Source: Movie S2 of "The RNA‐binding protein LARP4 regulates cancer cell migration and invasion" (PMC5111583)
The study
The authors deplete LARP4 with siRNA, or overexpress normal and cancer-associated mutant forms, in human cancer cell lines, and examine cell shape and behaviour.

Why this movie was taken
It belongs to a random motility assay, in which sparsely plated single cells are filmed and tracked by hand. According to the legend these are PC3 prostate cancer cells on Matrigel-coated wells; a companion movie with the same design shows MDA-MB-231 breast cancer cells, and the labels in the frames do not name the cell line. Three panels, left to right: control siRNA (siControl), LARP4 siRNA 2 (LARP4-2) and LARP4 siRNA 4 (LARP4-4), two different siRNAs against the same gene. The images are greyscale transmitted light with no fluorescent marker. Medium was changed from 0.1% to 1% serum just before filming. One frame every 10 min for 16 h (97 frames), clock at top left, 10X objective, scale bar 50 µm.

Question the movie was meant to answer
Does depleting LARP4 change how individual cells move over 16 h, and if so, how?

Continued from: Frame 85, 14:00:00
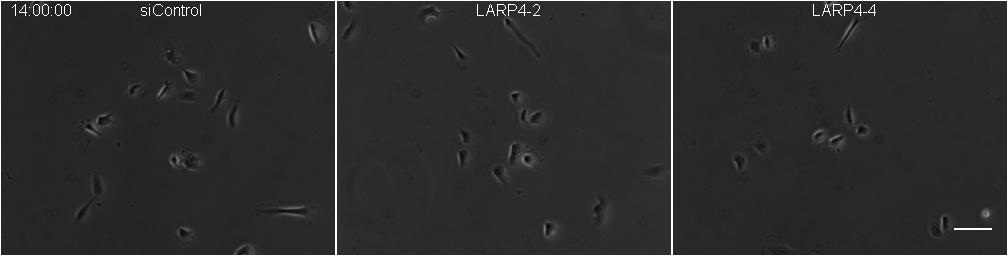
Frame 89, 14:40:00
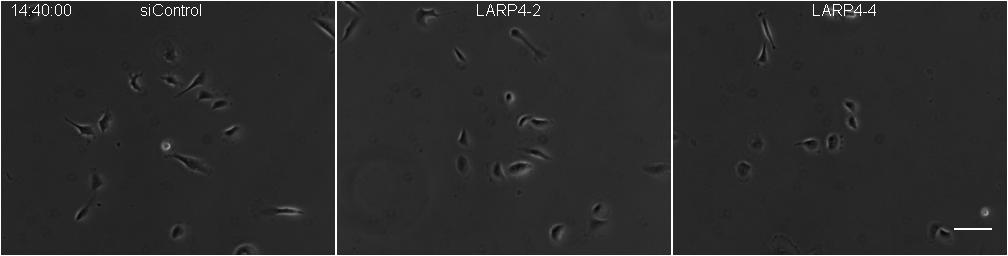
Contraction and respreading now take different outcomes in neighbouring cells. In siControl, the ragged sister re-forms a spindle about 50 µm long, while its compact partner is round and refractile by 14:10 and stays so, shifting about 20 µm without a visible front. So soon after cleavage a new mitosis is unlikely, and its smooth outline, without blebs or fragments, makes weak attachment a better reading than death. Nearby, one control spindle collapses within 10 min and respreads, while a flat cell glides about 20 µm to meet it.

In LARP4-2, the round cell elongates by 14:30 without dividing, excluding normal mitosis and favouring transient, perhaps contact-linked, rounding. Its neighbour moves on about 20 µm. A long LARP4-2 cell that has entered the field keeps its bright body at the rear of a process about 70 µm long, with a small fan at the tip.

In LARP4-4, a side-by-side pair, probably the new daughters, stretch into parallel spindles by 14:30 and slide past each other, so polarity returns about an hour after cleavage. Another spindle shifts toward the field edge and largely leaves view.

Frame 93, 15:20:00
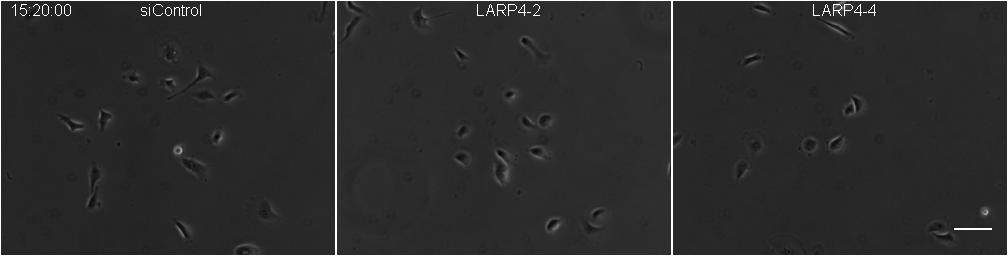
Rear release now flattens a control cell as well as moving it. In siControl, a long spindle withdraws its outer end by 14:50, bunching into a bright body behind a thin flat front. By 15:00 it has spread into that front as a broad, low-contrast cell about 25 µm away, then stays there. Probably the front's adhesions held while actomyosin freed the rear, but no new axis formed. The refractile daughter stays smooth and round and shifts about 15 µm without a front, consistent with weak attachment; its sister keeps its tail until 15:10, then withdraws it.

In LARP4-4, two touching spindles part from about 30 to 65 µm: one rounds at 14:50 and re-elongates crosswise by 15:10, while the other heads for the field edge. Contact-triggered repolarisation fits. Another pair touches and separates, one cell ending round, but a third stays in contact.

In LARP4-2, one pair parts by 15:00 while another closes up and overlaps, so contact again has no single outcome. The long LARP4-2 cell shortens from its rear toward the fan at its tip, another rear release.

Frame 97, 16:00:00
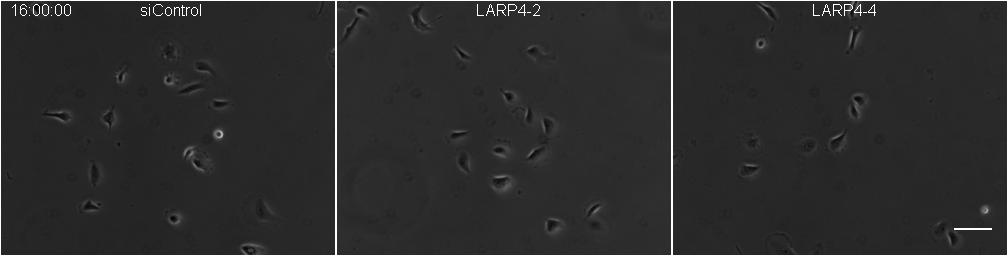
The compact control daughter is alive and can still grip the matrix: it stays round and refractile until 15:50, then flattens into a curved body against its probable sister by 16:00. Delayed or weak attachment fits. The sister pulls in to a ragged disc by 15:40, then spreads a broad lamella on its far side. Another control is tightly round from 15:40 without cleaving, and a control spindle rounds only at 16:00, so the film ends before either can be called mitotic.

In LARP4-4, a spindle collapses at 15:40 and re-elongates along a new axis within 10 min, probably repolarising after adhesion release. A touching pair turns around each other without parting, and another spindle ends round. The cell round since 11:40 has still not divided or respread after more than four hours, so it is arrested, dying or detached. In LARP4-2, an overlapping pair separates from about 25 to 40 µm, and the torn-off sliver is still attached.

All three conditions crawl, round, respread and divide. Over the first 12 h, LARP4-4 cells shifted about 0.5 µm/min between frames and LARP4-2 cells about 0.4, against 0.24 in control; hour by hour, only LARP4-4 travelled further. In the last four hours the three ranges overlap.

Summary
These cancer cells crawl through cycles of protrusion, adhesion and release on Matrigel, interrupted by rounding and mitosis. Actin polymerisation and actomyosin contraction presumably drive the shape changes, but no label shows them directly. Travel depends on asymmetry. A LARP4-4 spindle released its rear and shifted about 50-60 µm between 04:40 and 05:30, whereas another reached about 100 µm at 09:50, let go at both ends and stayed near its midpoint. A LARP4-2 cell with one broad front advanced steadily from 10:00 to 11:30. Another LARP4-2 cell with a front at each end was drawn out to about 85 µm and tore in two by 12:50.

Cells divided in every condition, about five times in control, four in LARP4-2 and six in LARP4-4, starting at 05:40, 08:40 and 02:10. Cleavage often followed rounding by 30-40 min, and daughters usually respread within 10-60 min, but in all three conditions one daughter could stay round long after its sister had spread. Many cells also rounded and respread without dividing. By 16:00 all three fields held more cells than at the start.

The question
The movie suggests that depletion makes cells move more, but the two siRNAs do it differently. Over the first 12 h, cells shifted between frames by about 0.24 µm/min in control, 0.42 in LARP4-2 and 0.52 in LARP4-4. Over one-hour spans LARP4-4 still led (0.27 against 0.16), whereas LARP4-2 equalled control: its cells reshape and reverse without persistence. After 12:00 controls speed up and the ranges overlap. LARP4-4 cells were also somewhat more elongated on average, yet lengths of 80 µm or so occurred in all conditions. The direction agrees with LARP4 knockdown in HEK293A cells, where speed about doubled [PMC10164935]. Few cells, one field per condition, several sessile flat controls, shape changes that inflate frame-to-frame shifts and no view of knockdown efficiency limit the comparison; repeats with many hand-tracked cells are needed.

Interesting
First, elongation and displacement come apart: the 100 µm LARP4-4 spindle barely travelled, while the fan-like LARP4-2 cell did. Balanced adhesion at opposing ends could explain this. I am confident of the contrast, less so of the mechanism; paxillin imaging, traction force microscopy and mild myosin II inhibition would test it.

Second, the LARP4-2 cell that tore apart (10:30-12:50) shows what happens when neither end releases: two crescent fronts pulled away, the bridge thinned to a thread and broke, and the smaller piece stayed attached to 16:00. It did not round first, so traction-driven fission is more likely than mitosis. I am confident of the separation, but one event cannot be attributed to LARP4 loss; a nuclear marker would show whether the piece is anucleate or the cell was binucleate.

Third, long rounding need not mean long mitosis. Two LARP4-2 cells (08:40-11:00 and 09:50-13:10) stayed round for over two and three hours, but each round body narrowed well before two flat cells appeared, so cleavage may have come early with a slow-spreading daughter on top. A LARP4-4 cell stayed round from 11:40 to the end. Confidence is low; a histone reporter, with siRNA-resistant LARP4 rescue, would separate slow mitosis from poor attachment.

